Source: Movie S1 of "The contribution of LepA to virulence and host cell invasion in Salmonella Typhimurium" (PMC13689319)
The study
The authors delete lepA, the gene for a highly conserved translation factor, in Salmonella Typhimurium ATCC 14028 and compare the mutant with the wild type in host cell infection, virulence gene expression, motility and growth.

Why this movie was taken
It belongs to the part that looks at the cell division apparatus. Live bacteria carry plasmid pDR122, which makes a MinD-GFP fusion together with MinE when induced with IPTG; Min proteins help place the division site. Bacteria lie on soft LB agarose pads with IPTG. Left: wild type; right: lepA mutant. Top: MinD-GFP (green), confocal maximum projection of 6 sections 150 nm apart; bottom: brightfield of the same fields. By the methods, one time point every 2.375 s for 5 min at 37 °C (the text also mentions 28 °C; the movie does not say which). No clock or scale bar is visible in the two frames seen.

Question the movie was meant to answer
How does the MinD-GFP signal behave over time inside the cells, and does it differ or not between the two strains?

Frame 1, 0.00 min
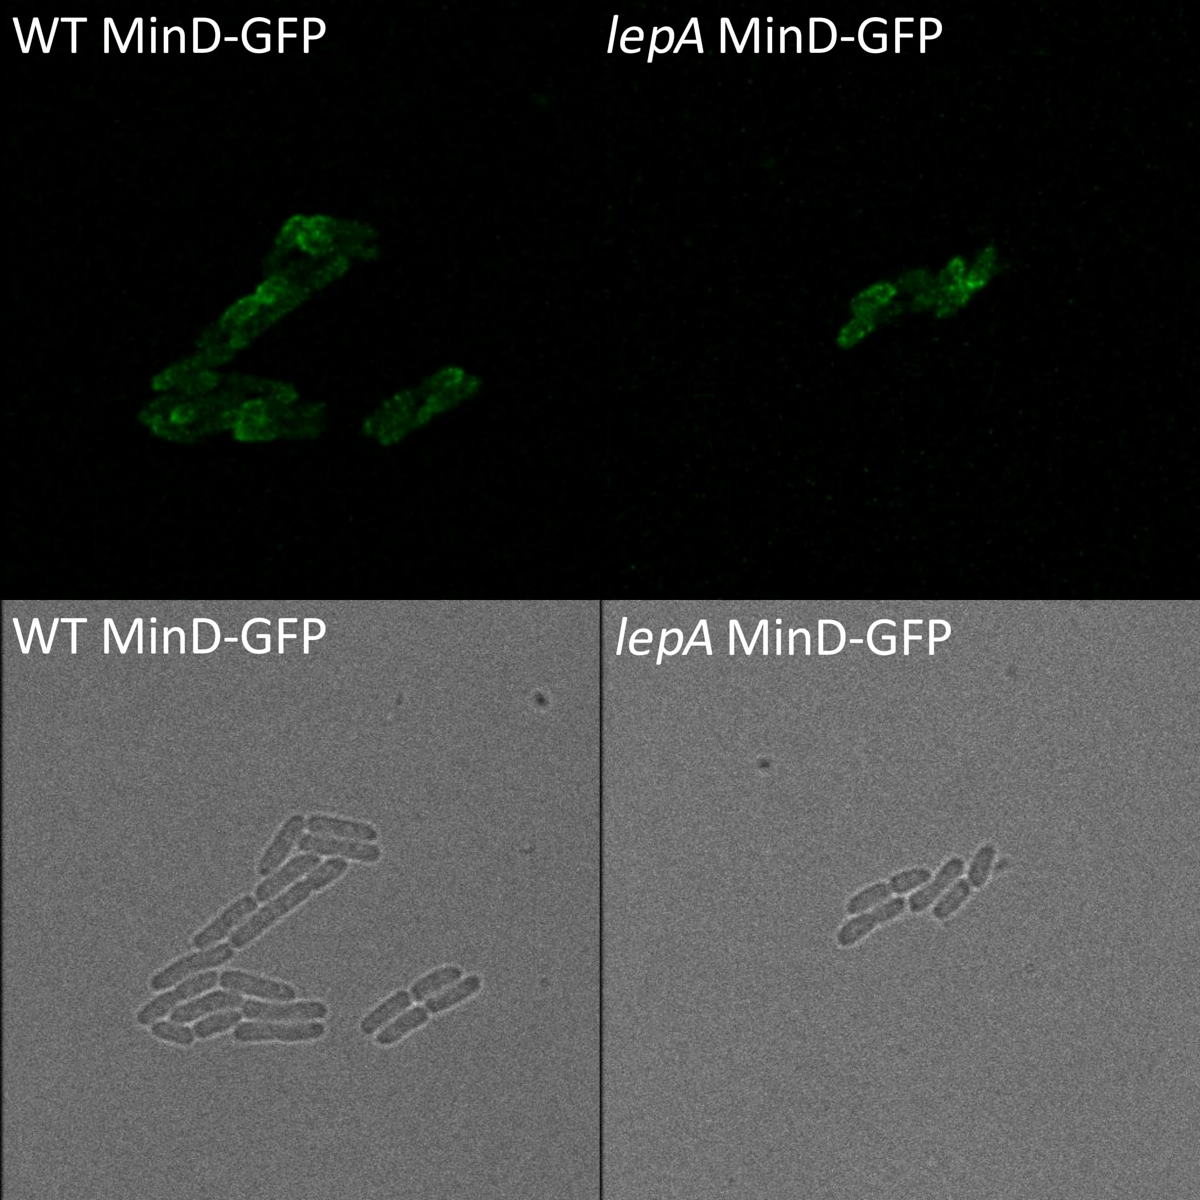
The Min system keeps division at midcell in these rod-shaped bacteria, and here it is caught at one instant. In the closely related *E. coli*, ATP-bound MinD dimerises and settles on the inner membrane, where it recruits MinC, which blocks FtsZ ring assembly. MinE then triggers ATP hydrolysis and releases MinD, which recharges in the cytoplasm and rebinds mostly at the opposite end. Cycles of tens of seconds leave the least inhibitor, on average, at midcell. The movie asks whether this cycle still runs without LepA, a translation factor whose loss could alter protein supply or membrane physiology. Because MinD-GFP and MinE come from an induced plasmid, it tests Min dynamics rather than native Min expression.

Both strains form small groups of rods, some joined end to end with constrictions, so they have probably been dividing. MinD-GFP is unevenly distributed in both. In the wild type, two neighbouring long rods carry more at one end than the other. In the mutant, one cell of an end-to-end pair is bright along its whole length while its partner is dim. Signal along some cell edges suggests membrane binding, though the projection overlays membrane and cytoplasm. Mutant cells look somewhat shorter, but only six rods are present, two of them waisted at midcell. This snapshot fits oscillation but cannot distinguish it from static patches.

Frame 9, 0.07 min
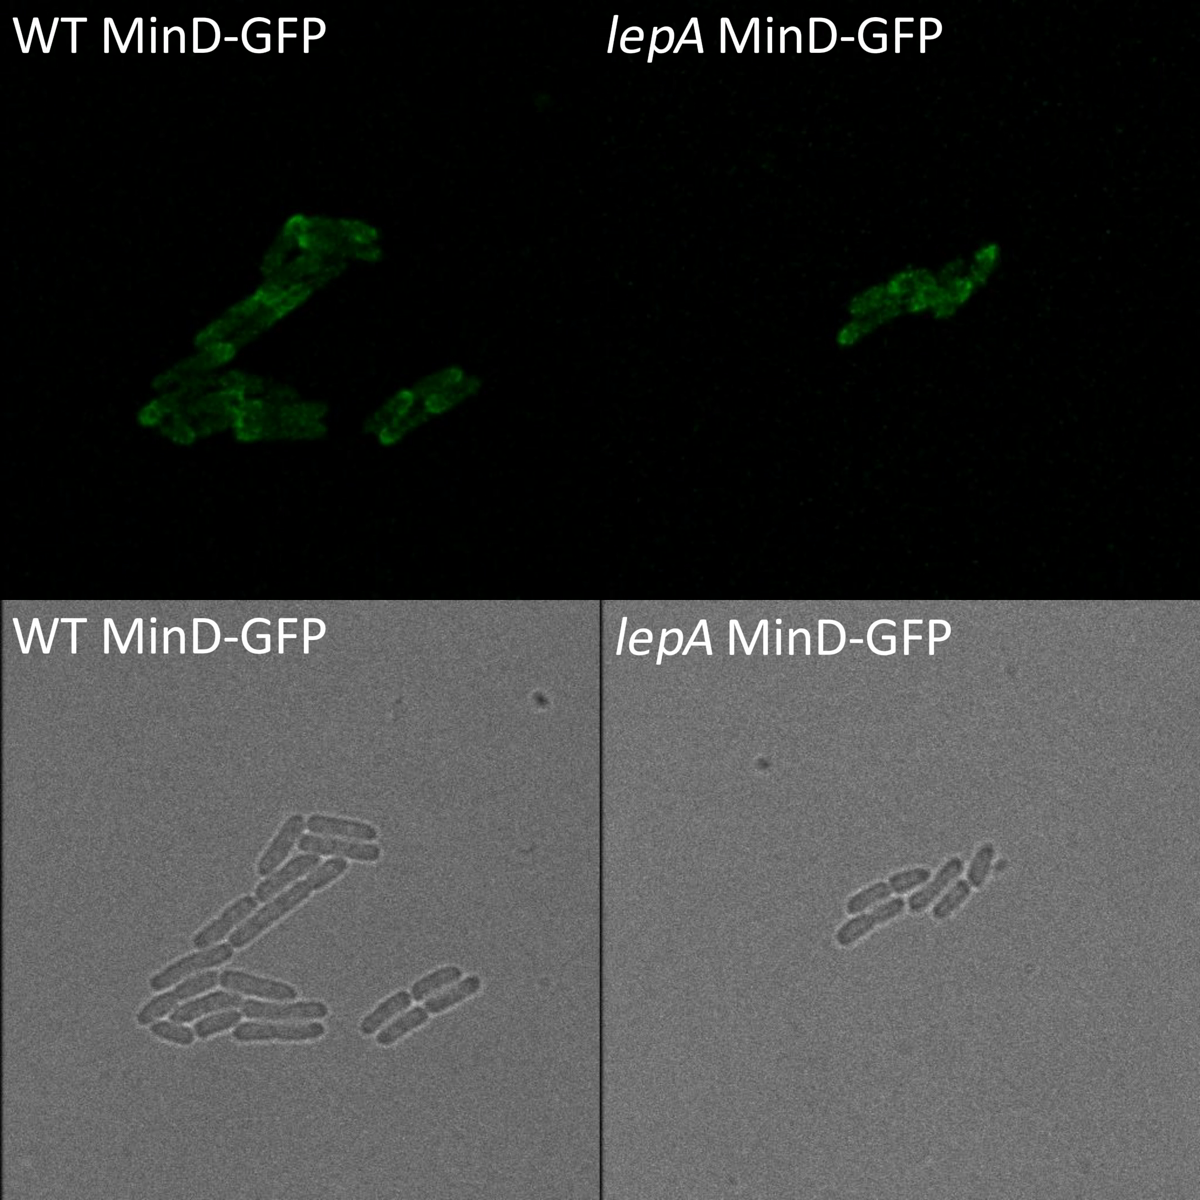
MinD relocates within seconds in both strains, so the patches are not static. In the wild-type group of four rods standing apart, spotty signal along two side-by-side cells gathers at opposite ends, suggesting that each cell runs its own cycle. Elsewhere, wild-type ends that were dim gain MinD, including the far ends of two parallel rods. In the mutant, signal sharpens at two outer cell tips, while one cell of an end-to-end pair dims and its dim partner brightens. If their septum is still open, MinD may be crossing a shared cytoplasm; otherwise, each cell is redistributing its own.

The rods themselves keep their shape and position. New synthesis and GFP maturation are too slow to explain the gains, and bleaching cannot create them. MinE-stimulated release followed by membrane rebinding probably does. LepA is therefore not needed for MinD to move, but no return stroke is clear yet, so periods cannot be compared.

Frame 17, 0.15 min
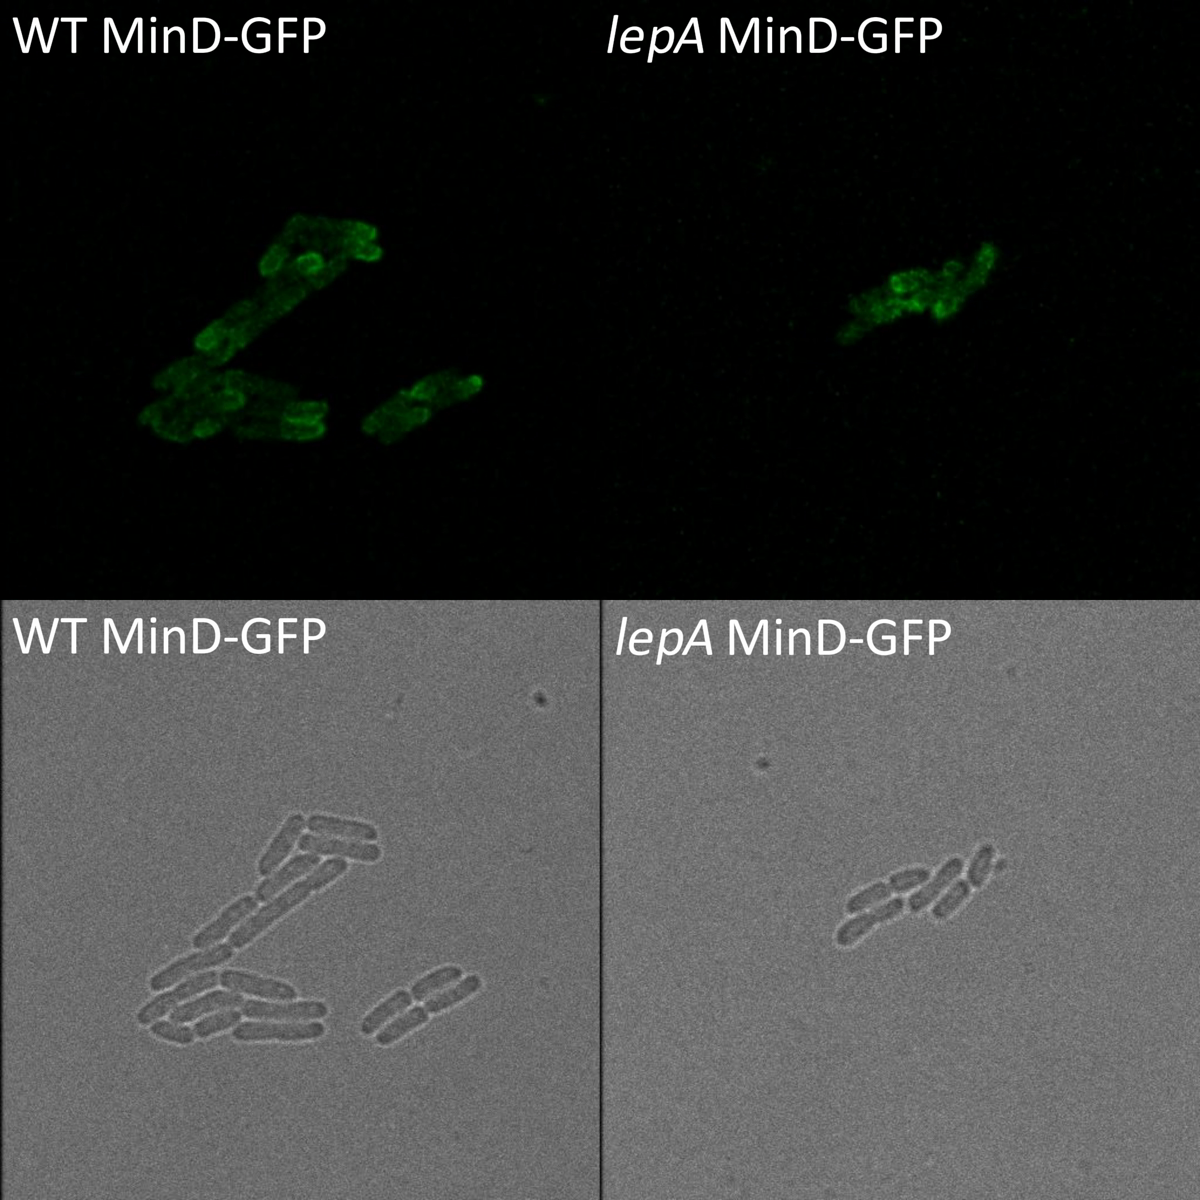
MinD is now completing transfers from one end of individual cells to the other, the half-cycle expected of an oscillator. In the wild type, two parallel rods empty their ends nearest the larger cluster, pass through a state with MinD at both ends, and then form U-shaped caps at the far ends. These outlines fit membrane-bound MinD. The intermediate suggests that MinE strips the old cap while released MinD, probably recharged with ATP, already binds the opposite pole. In the separate group of four, three rods have switched ends and the fourth is caught midway with MinD at both, and side-by-side neighbours move in opposite directions. This strengthens the case for independent cellular clocks.

In the mutant, the bright outer tip of one constricted rod dims as its inner half fills, so removal and rebinding also continue without LepA. In the end-to-end pair, the cell that began bright has emptied along its whole length and its partner is now full. One cell losing what the other gains fits a single pool of MinD crossing a septum that is still open. The wild-type shift takes roughly 4–5 s, but this is not a full period, and a rate difference between strains cannot yet be judged.

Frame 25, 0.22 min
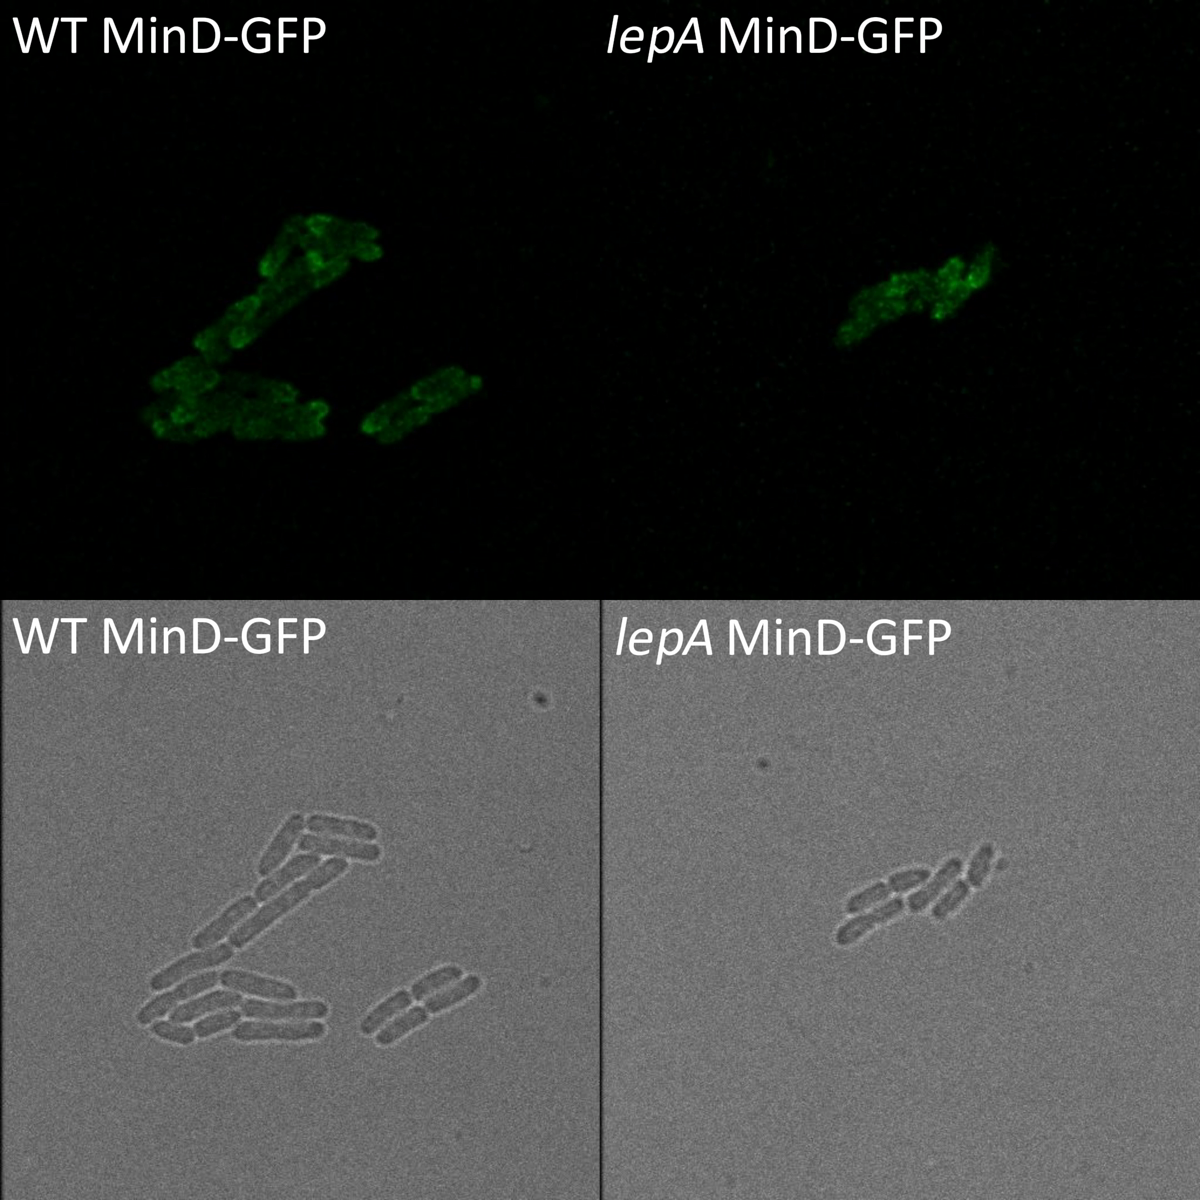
MinD caps are now being dismantled in the wild type: in the two parallel rods, the U-shaped caps persist briefly, then shorten toward the far poles, leaving mainly a small patch at one tip and diffuse signal along the bodies. In *E. coli*, MinE concentrates at a cap's inner rim and strips MinD from there toward the pole; the same process probably acts here, though MinE is unlabelled. Nearby rods are in other phases. In the group of four, MinD builds at the outer tip of one rod while the brightest tip of another fades, again fitting separate cellular cycles.

In the mutant, the outermost rod loses MinD from its outer tip as signal strengthens toward its inner end. The constricted rod's outer tip, dim before, brightens again, so this looks like a return stroke without LepA. Crowding blurs cell assignments, and one apparent return cannot establish a period or show that the strains match.

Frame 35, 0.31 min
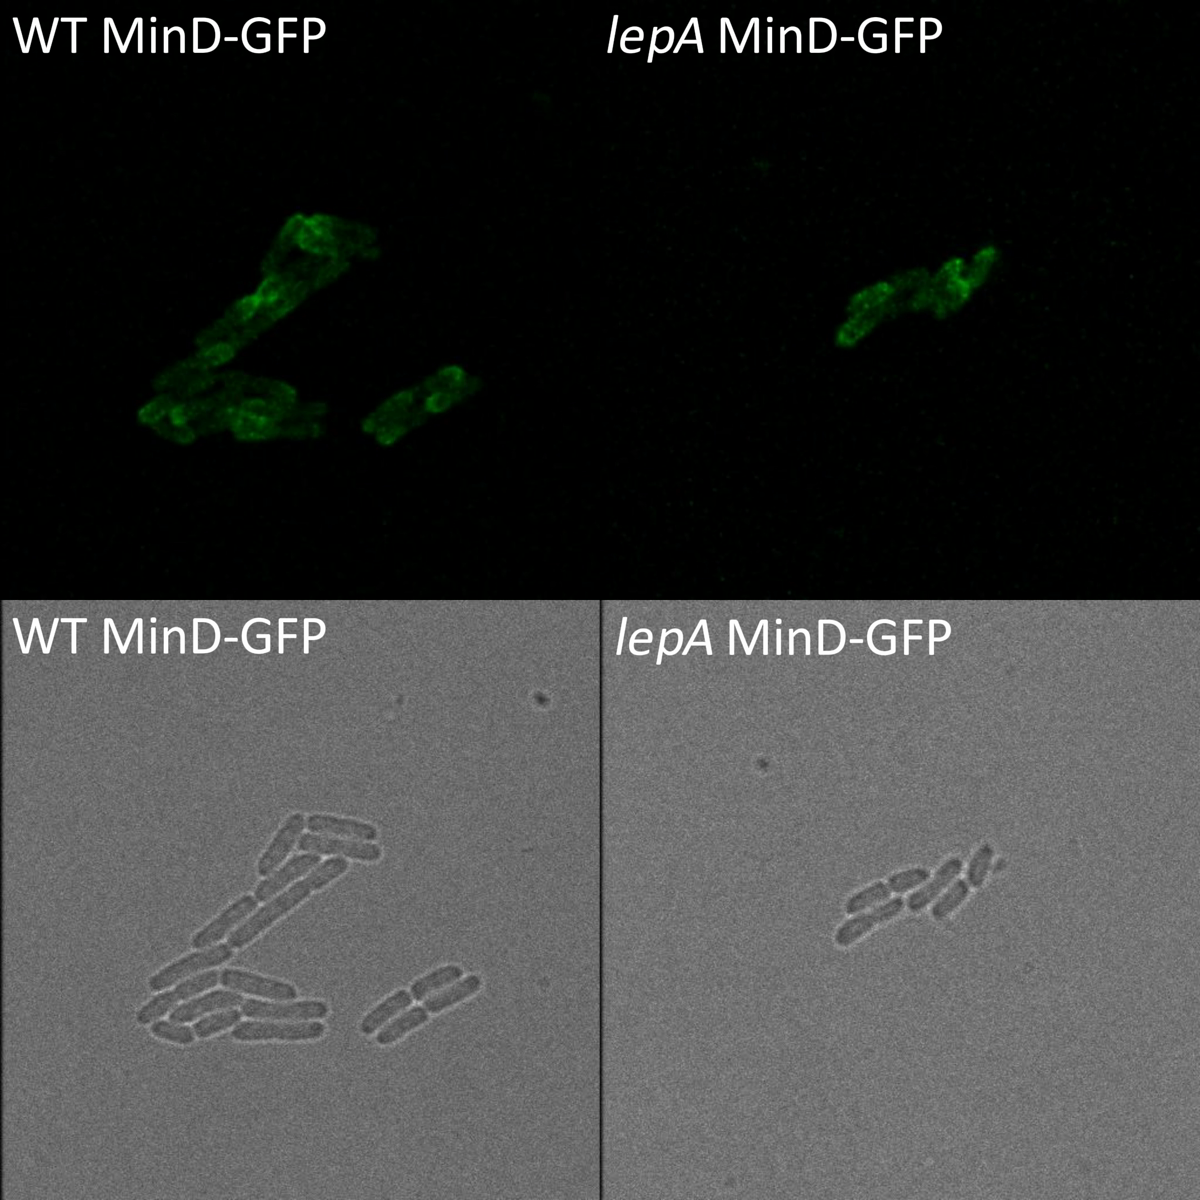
MinD has now made the return trip in the wild type, so this is a true oscillation rather than a one-way relocation. In the two parallel rods, the remaining far-end signal gives way to strong signal at the ends nearest the cluster, where MinD had been at the start. Much of this switch happens within a few seconds. That abruptness suggests MinE-driven release feeding cooperative rebinding at the opposite pole. One round trip thus takes very roughly 15–20 s.

Other wild-type rods also switch ends. In the group of four, one rod loads its outer tip while its side-by-side partner shifts MinD inward, so these two are now out of step.

In the mutant, MinD regains the outermost rod's outer tip after leaving it, and the constricted rod's outer tip strengthens further. The end-to-end pair also completes its swap: the cell that filled is dim again and its partner has regained MinD along its whole length. The two cells therefore still behave as the two halves of one oscillator, probably because their septum is not yet closed. Without LepA, MinD still reverses direction, apparently on a similar timescale, although one crowded cycle cannot exclude a modest difference in period.

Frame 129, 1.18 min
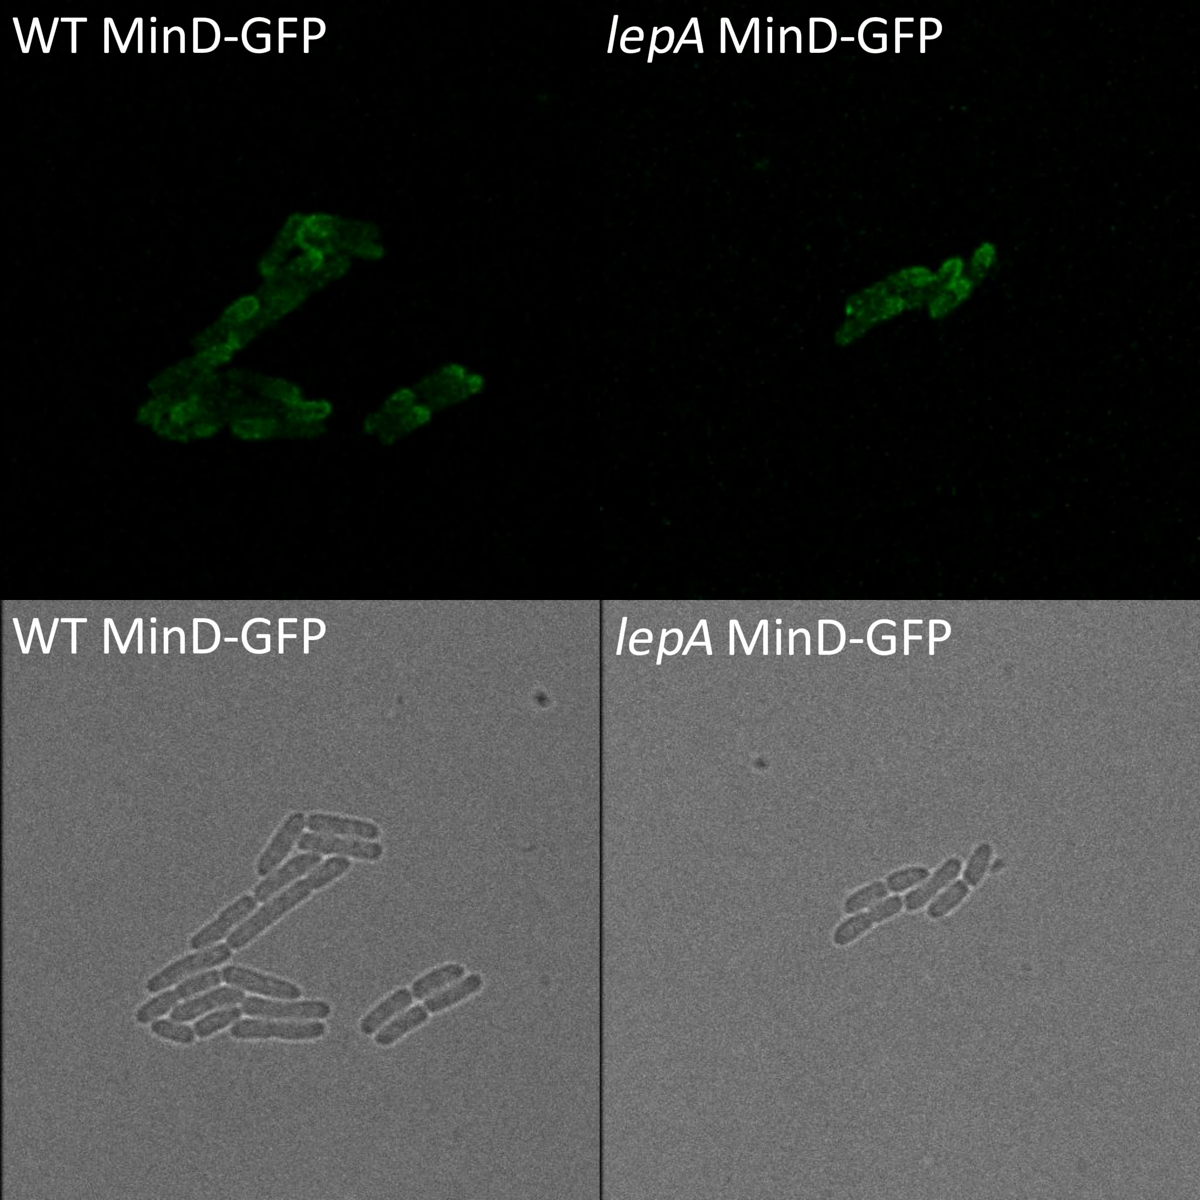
The Min oscillator is still running after about three wild-type cycles, so MinE-driven release and ATP-dependent rebinding are sustained rather than a passing rearrangement. In the lower two parallel wild-type rods, MinD holds the ends nearest the cluster, crosses within about 2–5 s, caps the far ends for several seconds and then returns. Their round trips average about 19 s and 18 s, and this small mismatch has already parted them: one still caps its far end while MinD in the other is back at the inner end.

In the separate group of four, the side-by-side pair that was in opposite phase now carries MinD at both outer tips together. Opposition between neighbours is therefore not fixed: their phases drift because each cell's period differs slightly, which supports independent clocks.

In the mutant, the constricted rod's outer tip fills and empties again. The end-to-end pair behaves differently from separate neighbours. For about three cycles of some 20 s, one cell has filled along its whole length while the other darkened, as expected if one pool crosses an open septum. In the last few seconds the receiving cell has collected MinD at its far pole rather than beside the septum, a first hint that the pattern is changing. Oscillation thus persists without LepA on a similar timescale.

